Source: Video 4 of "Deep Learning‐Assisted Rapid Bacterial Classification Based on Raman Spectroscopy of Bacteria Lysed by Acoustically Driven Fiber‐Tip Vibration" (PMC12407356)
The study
The authors drive a pulled quartz fiber (tip 10–20 µm wide) with a piezoelectric transducer inside a water-filled glass capillary (inner diameter 1 mm). The vibrating tip sets up streaming flow and mechanical stress around it. They test what this does to particles, cells and bacteria, and then record Raman spectra from treated samples.

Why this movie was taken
It belongs to tests of the device on samples of different sizes: Paramecium (single-celled organism), 3T3-L1 mouse fibroblasts and E. coli. The matching figure compares samples before and after 30 s in the torsional vibration mode. The opening frame is a round microscope field labelled "Before" and "Paramecium"; the last frame is an unlabelled round field. Whether the other two samples also appear, and which sample the last frame shows, is unsure. It looks like an edited series of clips. No fluorescent marker is mentioned. No clock or scale bar is visible in the two frames seen; the frame interval is not stated.

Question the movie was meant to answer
How do the cells look before, during (if shown) and after exposure to the vibrating tip, and does anything about them change?

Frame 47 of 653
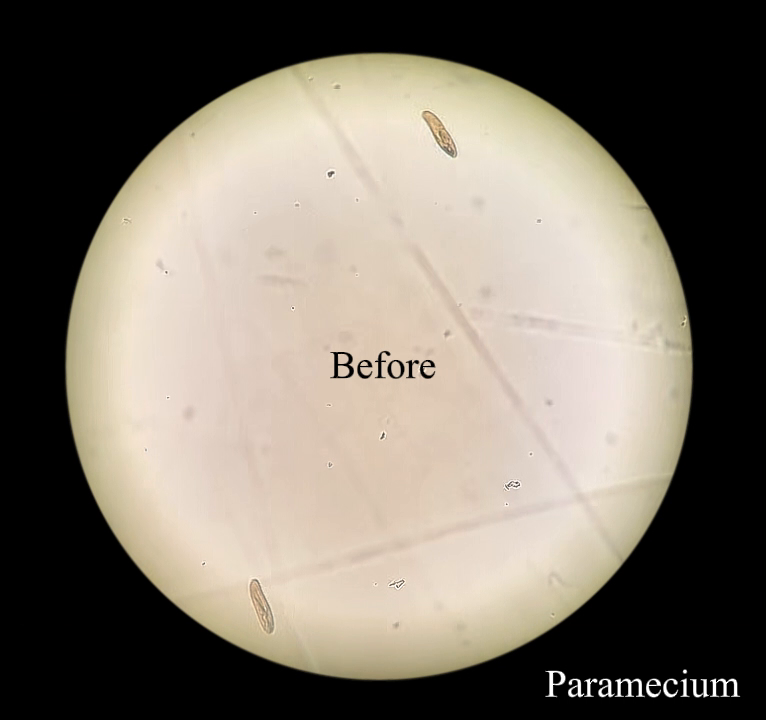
Each Paramecium here is a single large cell that has to swim, feed and hold its shape on its own. A stiff but flexible pellicle, made of the surface membrane, underlying alveolar sacs and cortical cytoskeleton, keeps the body elongated and anchors thousands of cilia. From other work, these beat in coordinated waves that drive the cell along a helical path and sweep food into the oral groove. Contractile vacuoles pump out the water that enters by osmosis. Touch at the front opens calcium channels, and the calcium influx reverses the ciliary beat so the cell backs away, whereas touch at the rear triggers potassium currents that speed forward swimming.

The vibrating tip will probe the limits of this design: whether streaming and shear merely carry and stimulate the cells, or rupture the membrane and cortex so that cytoplasm spills out.

Before treatment, the two visible cells look structurally intact, with slender bodies, smooth unbroken outlines and contents held inside. The dark, granular inclusions toward one end of the upper cell are probably food vacuoles, though crystals or other organelles are possible. Cilia are not resolved, and one frame cannot show swimming, so intact shape is the evidence for health so far, not motility.

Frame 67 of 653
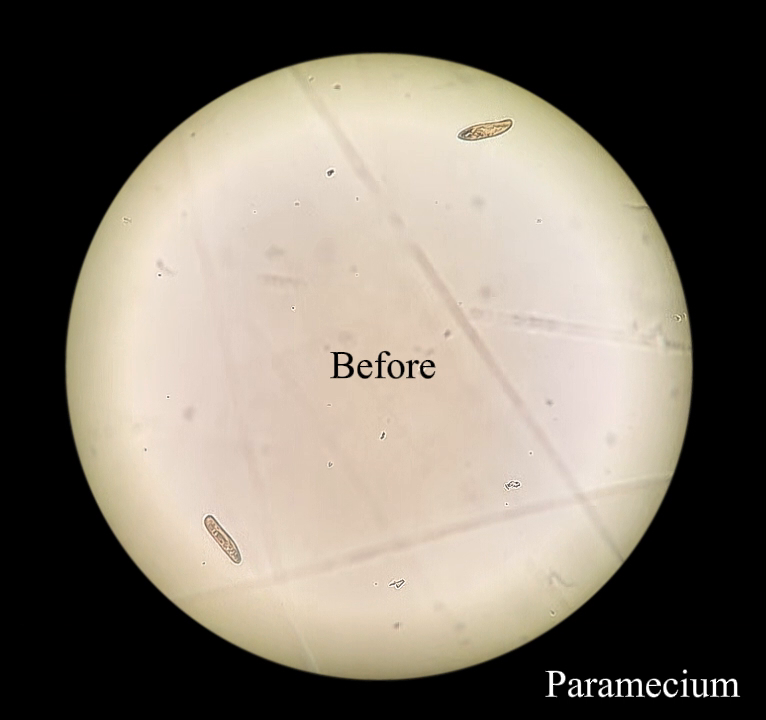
Both Paramecium are swimming under their own ciliary power, which adds motility to the intact shape seen earlier. Nearby particles stay almost still while the cells travel along different paths, so a shared flow is an unlikely cause.

The upper cell first pivots nearly on the spot, swinging its paler end through roughly 100°, then slows its turn and advances with that end leading. The paler end is therefore probably the front, and the dark inclusions lie toward the rear. This pivot and restart resemble the end of an avoiding reaction, in which falling internal calcium lets cilia return from reversed to forward beating. No clear backing appears, so a spontaneous turn is equally possible.

The lower cell swims forward by more than a body length while veering gently, as expected from sustained, slightly asymmetric ciliary thrust. Both bodies keep their outlines while turning, so the pellicle remains intact before treatment.

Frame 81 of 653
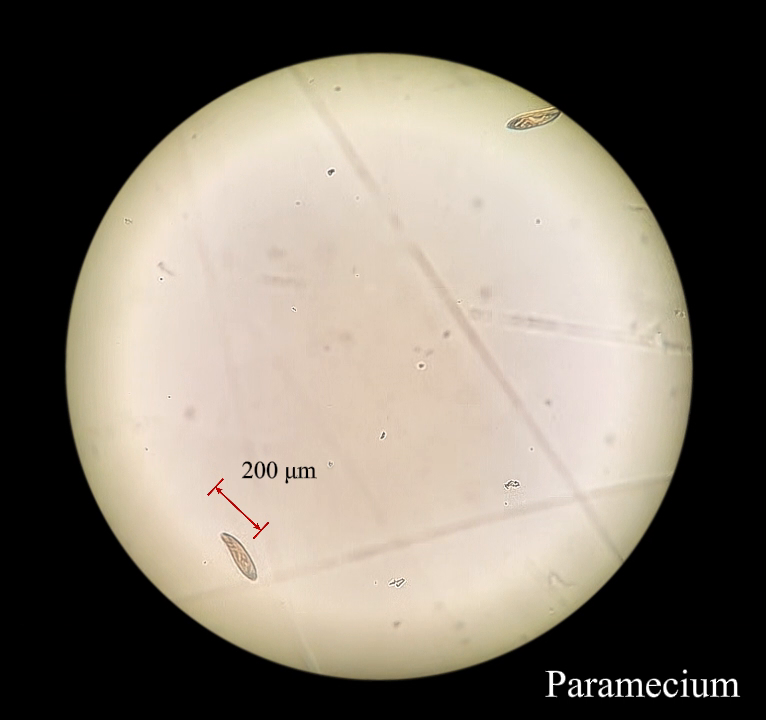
The lower Paramecium reverses along its own axis, which probably reflects a brief switch in ciliary beating. It first creeps forward with the same end leading as before, then retreats about half a body length with the opposite end first, without turning end for end. This resembles the backing phase of an avoiding reaction, which in other studies is triggered by a calcium-based action potential (PMC9946239). No obstacle is visible, so the trigger could be spontaneous.

As it backs, its outline changes from an even rod to an asymmetric slipper with a narrow front and a fuller middle. The cell is probably rolling about its long axis and bringing its oral groove into profile, rather than being deformed.

The upper cell keeps its forward stroke and swims about three quarters of a body length with its paler end leading, supporting that end as the front, and it begins to slip out of the field. Against the 200 µm bar the bodies are close to 200 µm long, some ten to twenty times the fiber tip's width, so tip stress could act on only part of a cell.

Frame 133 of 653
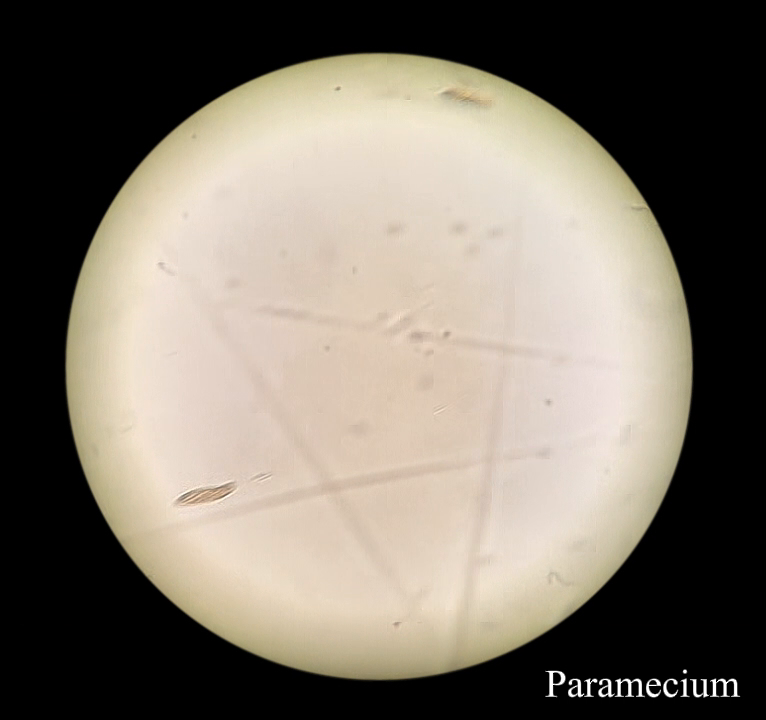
The lower Paramecium follows its retreat with a turn and renewed forward swimming, the sequence expected of an avoiding reaction. It backs a little further, then its front swings through about 105°, with little displacement at first. The cell then advances well over a body length past stationary particles with its narrower, slightly curved end leading. This is the end that led before the retreat, so it is very probably the front.

In other studies, calcium channels close and pumps lower ciliary calcium after a reversal. Cilia recover their forward stroke at different times around the body, which pivots the cell before full thrust returns. In an immobilized cell, for instance, flow can reverse at the rear but not at the front right, giving a swirl (PMC9946239). Uneven recovery probably happened here, though calcium is not measured and the trigger remains unknown.

The later joint shifts of cell and particles are two stage pans, not swimming or streaming. Between and during them the cell still gains on the debris, and its streaked interior is motion blur, not damage. The upper cell swam out of view, and the second pan probably brings it back. Both cells thus remain untreated and show no leakage.

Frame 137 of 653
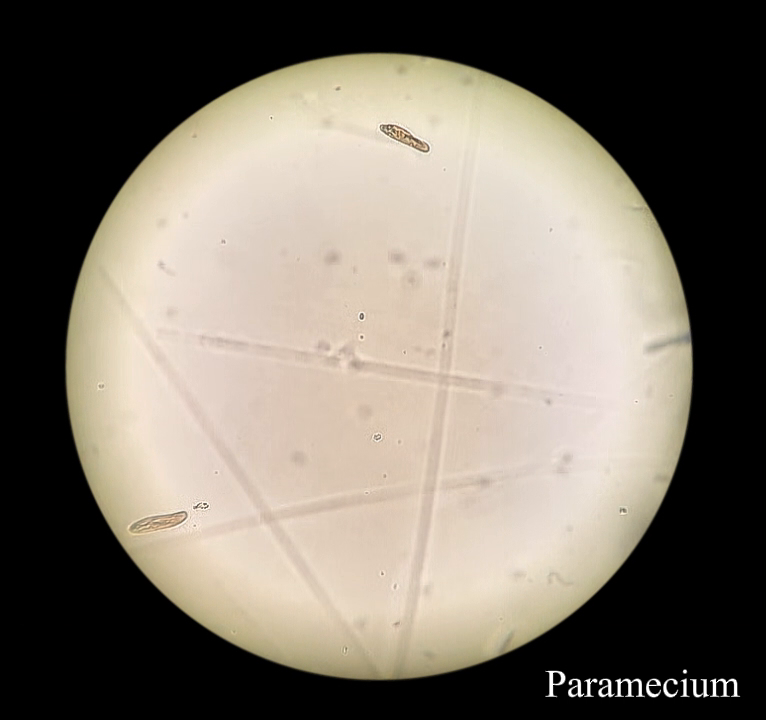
The lower Paramecium keeps its cilia in forward stroke. Measured against the debris, it gains about a quarter of a body length toward a small particle cluster just ahead, and it does so at an even pace right up to the last frame. Its recovery from the avoiding reaction therefore holds.

The interior of each cell is now readable, which supports the earlier view that the streaks were motion blur. The upper cell is probably the one that left view: dark inclusions crowd its broader end and extend forward, while the narrower end is paler, matching the front assigned earlier. Those inclusions are most likely food vacuoles, which in other work circulate with streaming cytoplasm as they digest. The lower cell is paler and streakier, perhaps because it holds fewer vacuoles.

Both pellicles form continuous outlines with no blebs or spilled cytoplasm, a clear pre-treatment reference for any later rupture.

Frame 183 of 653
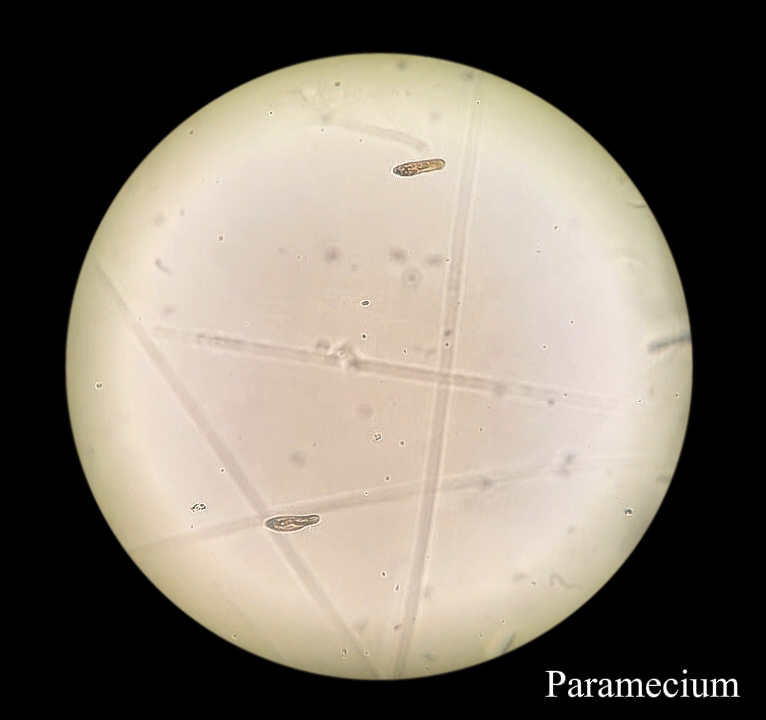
Both Paramecium swim forward and then back up, probably because their cilia briefly reverse as in an avoiding reaction. The upper cell advances with its paler end leading, slows to a near halt, then retreats almost a body length with its dark, vacuole-rich end first. The body swings through roughly 75° as it backs, so reversal and reorientation overlap. This clear backing firmly supports the paler end as the front.

The lower cell overlaps and passes the particle cluster without reversing, and covers about three body lengths before slowing. It then backs about half a length with little turning, so the cluster is an unlikely trigger, and the two may lie at different depths.

The upper cell reverses first and the lower one only about eight frames later, while debris stays nearly still, which argues against bulk flow. A shared disturbance could have opened calcium channels in both cells, but coincidence is equally possible, since Paramecium also makes spontaneous avoiding reactions, about one every five seconds in one study (PMC9946239). Both pellicles stay continuous, so these untreated cells still have working excitability and ciliary control.

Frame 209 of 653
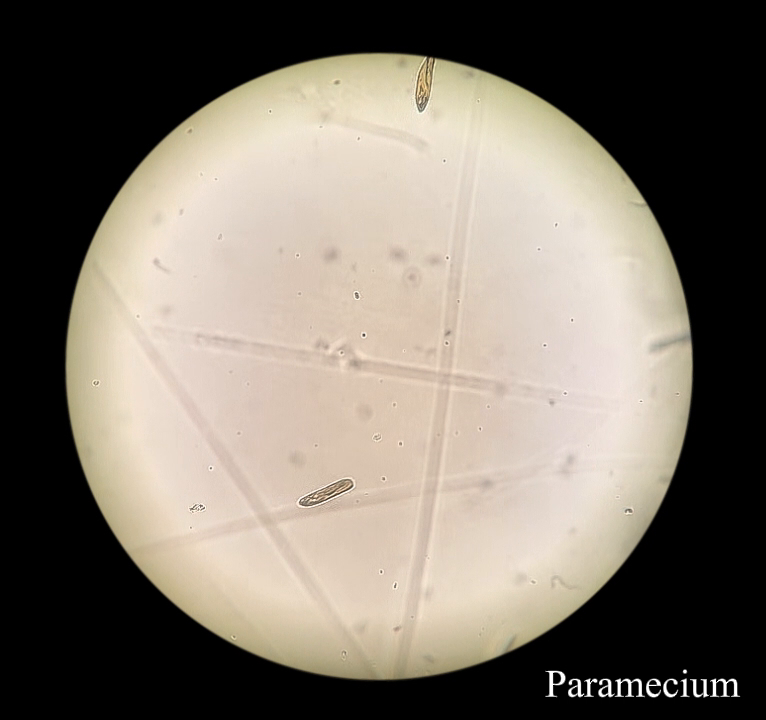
Both Paramecium complete the avoiding reactions that began with backing: their cilia return to a forward stroke and drive them off on new headings. The upper cell first pivots through roughly 75° almost in place, then swims more than a body length at a steady pace, paler end leading, and starts to leave the field.

The lower cell restarts slightly later. It backs nearly another half length, broader end first, before reversing and advancing about a body length along a course turned by only about 30°. Counted from the start of each reversal, the two cells back for a similar number of frames and over similar distances, just under a body length, yet the upper one turns about five times as far. That fits other work in which the backing time and turning angle of spontaneous avoiding reactions vary widely and are only weakly related (PMC9946239). The cells probably differ in how evenly ciliary beating recovers around the body, and the pose of the oral groove also affects the angle seen in this plane.

The lower cell's outline changes from a slipper with a narrow front to an even rod as it restarts, probably by rolling its oral groove out of profile. Both pellicles remain continuous, with no leakage.

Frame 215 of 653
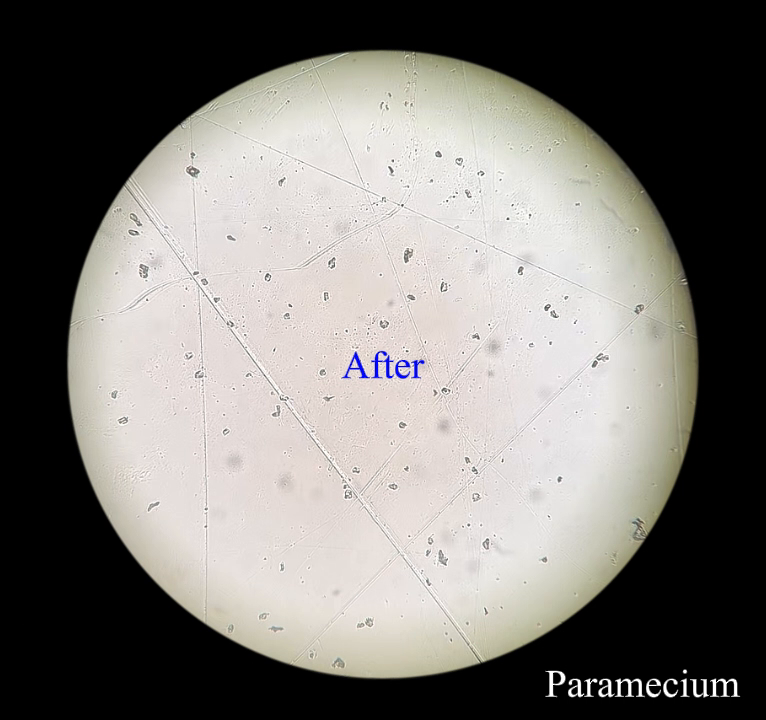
After 30 s of treatment, the Paramecium population has probably been broken apart: this "After" field holds no intact slipper-shaped body, only scattered dark, irregular particles and much finer granules. If the magnification is unchanged, the larger pieces are at most about a third of a body length, smaller than the sphere a whole cell would form if it merely rounded up.

Shear near the tip probably tore the surface membrane and cortex more widely than they could reseal. In other work, the ciliate Stentor often survives even being cut in two, but closing such wounds takes of the order of 1000 s (PMC8017755). Repeated tearing within 30 s could outpace repair of that kind, letting calcium flood in and cytoplasm pour out. The compact pieces could be food vacuoles, crystals, nuclei or pellicle scraps, and the fine granules dispersed cytoplasm; none can be identified here.

The movie cuts from untreated to treated, so rupture itself is not seen. This is also a different field, so intact cells may lie elsewhere and some debris may predate treatment, though the earlier field was much cleaner.

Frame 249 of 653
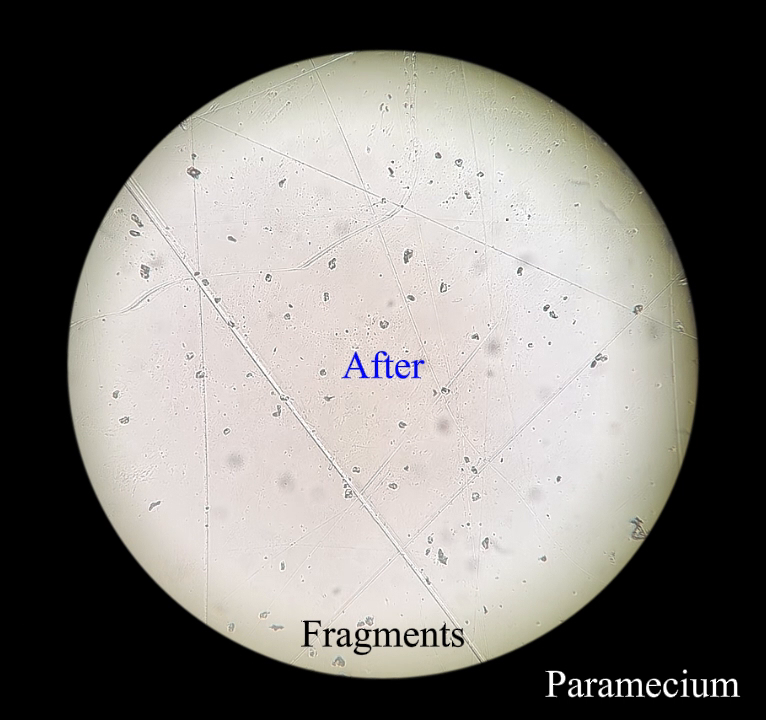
The treated Paramecium material shows no sign of life or recovery. Every larger piece and the fine granules keep their place and shape, and none swims, spins, swells or reseals. Before treatment, intact cells travelled more than a body length in a similar number of frames, so ciliary propulsion is missing here, provided both clips play at the same speed.

In other work, ciliate pieces that keep a sealed membrane, ATP and beating cilia can go on swimming. These probably lack at least one of those, as expected if rupture let ATP leak away and calcium flood in. Their stillness alone does not prove death, because settled or stuck debris would look the same.

The authors now label the material "Fragments", which supports the earlier reading of cell breakage over mere rounding up, although which organelles or cortical scraps the pieces represent remains unknown.

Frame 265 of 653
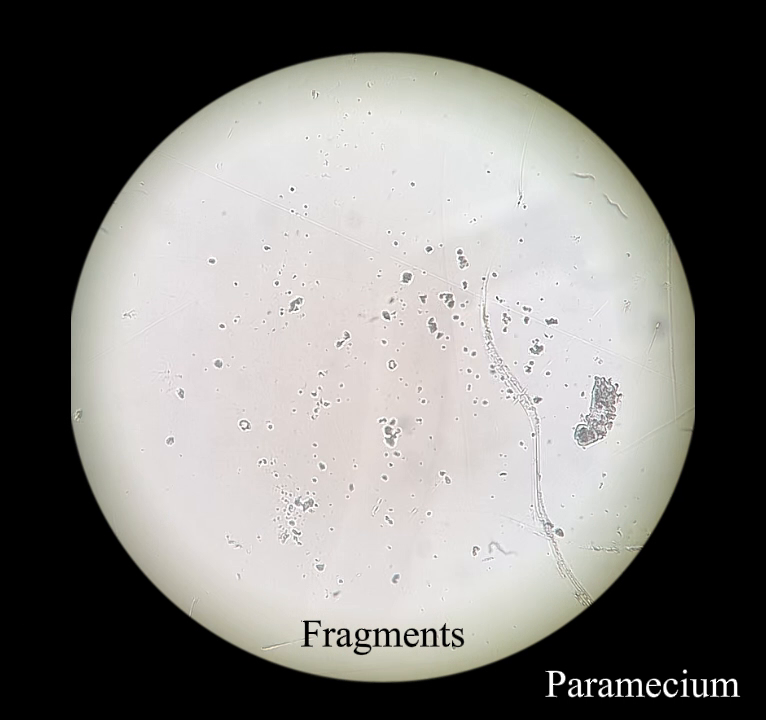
Treatment seems to have damaged the Paramecium unevenly, leaving some material in large pieces while reducing the rest to scraps. The first fragment field stays motionless to its end, then the movie cuts to another field still labelled "Fragments", so the new arrangement is not a change within one sample.

Here one ragged, granular body is roughly as long as an untreated cell and about half again as wide, if magnification is unchanged. It is probably a torn cell whose cortex partly held together, because one end keeps a smooth, rounded edge while the rest is jagged and packed with dark granules. In other work, the epiplasm, a sheet of protein scales centred on the basal bodies, helps keep Paramecium slender and resistant to pressure (PMC2709106), so it may outlast the membrane, though that is a guess here. A clump of fragments stuck together would look similar.

Looser granule clusters nearby could be cytoplasm and vacuoles spilled from single cells. The earlier note's picture of only small pieces therefore does not apply everywhere. One frame of this field cannot show whether anything still moves.

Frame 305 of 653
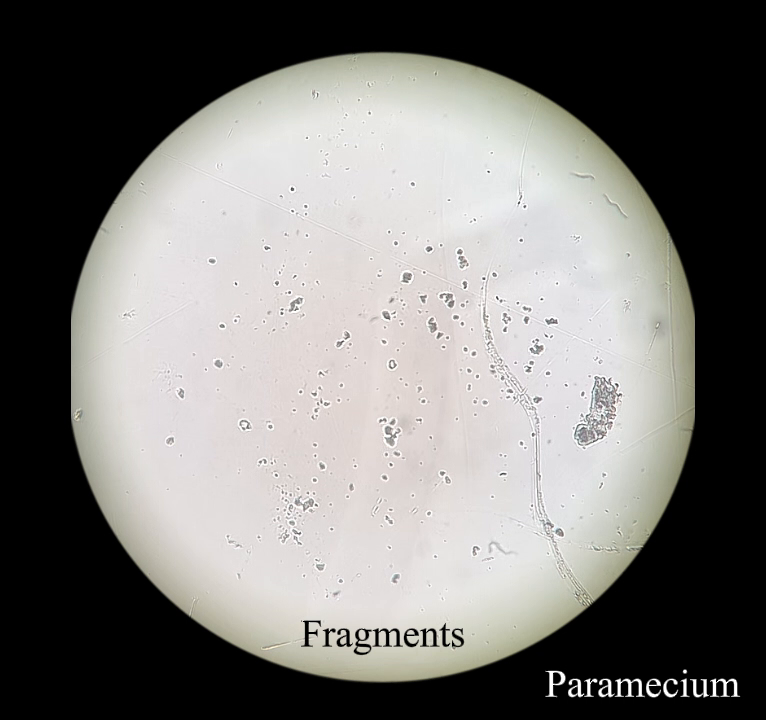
The fragments in this second field stay inert, which answers whether anything here still moves. The large ragged body, probably a torn cell, keeps its outline over 40 frames. It does not creep or rotate, as patches of beating cilia might make it do, and it sheds no further granules. The cell breakdown therefore appears finished, not still leaking or slowly dissolving, at least on this short timescale.

The looser granule clusters also hold their arrangement, with no streaming inside or around them. In living Paramecium, cytoplasmic streaming and contractile vacuoles keep the interior changing, so their absence fits lost energy supply and membrane integrity, though slow vacuole cycles could be missed.

Even the finest granules show no clear jitter. They have probably settled or stuck to the glass, but a held still image would look identical, so the stillness supports cell death only weakly. The broken shapes remain the stronger evidence.

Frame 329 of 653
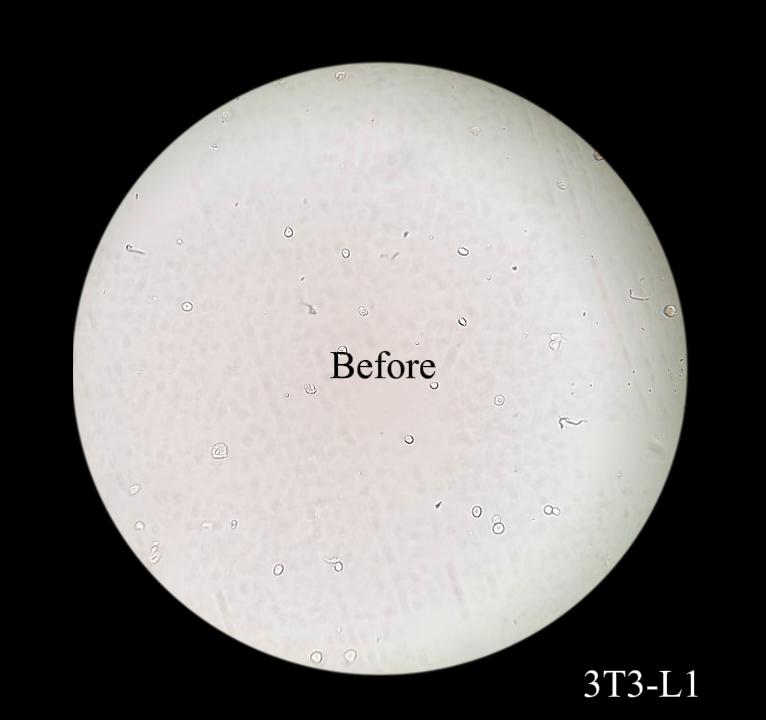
The Paramecium fragments stay inert until their clip ends, and the movie moves on to untreated 3T3-L1 mouse fibroblasts. In other work, these cells spread on a surface by anchoring actin stress fibres through integrin adhesions. Here most are small and round, so they have probably been detached for suspension. Without those anchors, the contractile actomyosin cortex pulls a cell toward a sphere, so roundness alone is not damage.

Many cells keep a sharp, closed rim, which suggests an intact membrane. A few touching pairs could be recent daughters or cells stuck together. Some bodies are paler, irregular or granular already, so not every imperfect cell seen later can be blamed on treatment. The dark specks and threads between them may be debris or merely dirt in the optics; a single frame cannot tell.

These cells lack a pellicle and rely on a thin cortex under the membrane. At the typical 15–20 µm, each would be about as wide as the tip, so shear could load the whole cell. One frame without a viability dye cannot show how many are alive.

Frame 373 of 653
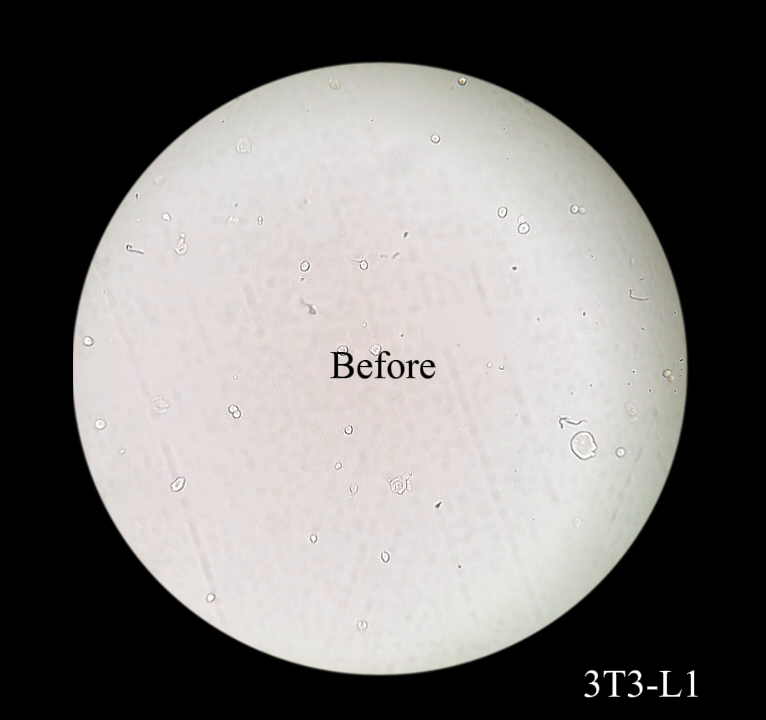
The 3T3-L1 cells are not moving themselves. They rest passively on the surface while the stage pans twice, bringing more of the untreated population into view. Cells, touching pairs and a cell with a thin tail all shift together, keeping their spacing. Fibroblasts crawl by actin-driven protrusion over minutes to hours in other work, and streaming would shear neighbours apart, so neither fits.

Cells that can be followed keep their outlines and closed rims, so membrane and cortex appear stable through the pans. The pairs also stay together, so they are stuck or newly divided rather than chance neighbours.

Many dark specks and hooked threads stay fixed while the cells move, so they are dirt in the optics, and the sample itself is fairly clean.

The newly seen area is mixed: mostly small round cells, one ragged granular body that is probably a dying cell or clump, and one smooth body about three times a typical cell's width, perhaps a swollen cell or a bubble. Damage-like shapes therefore exist before treatment.

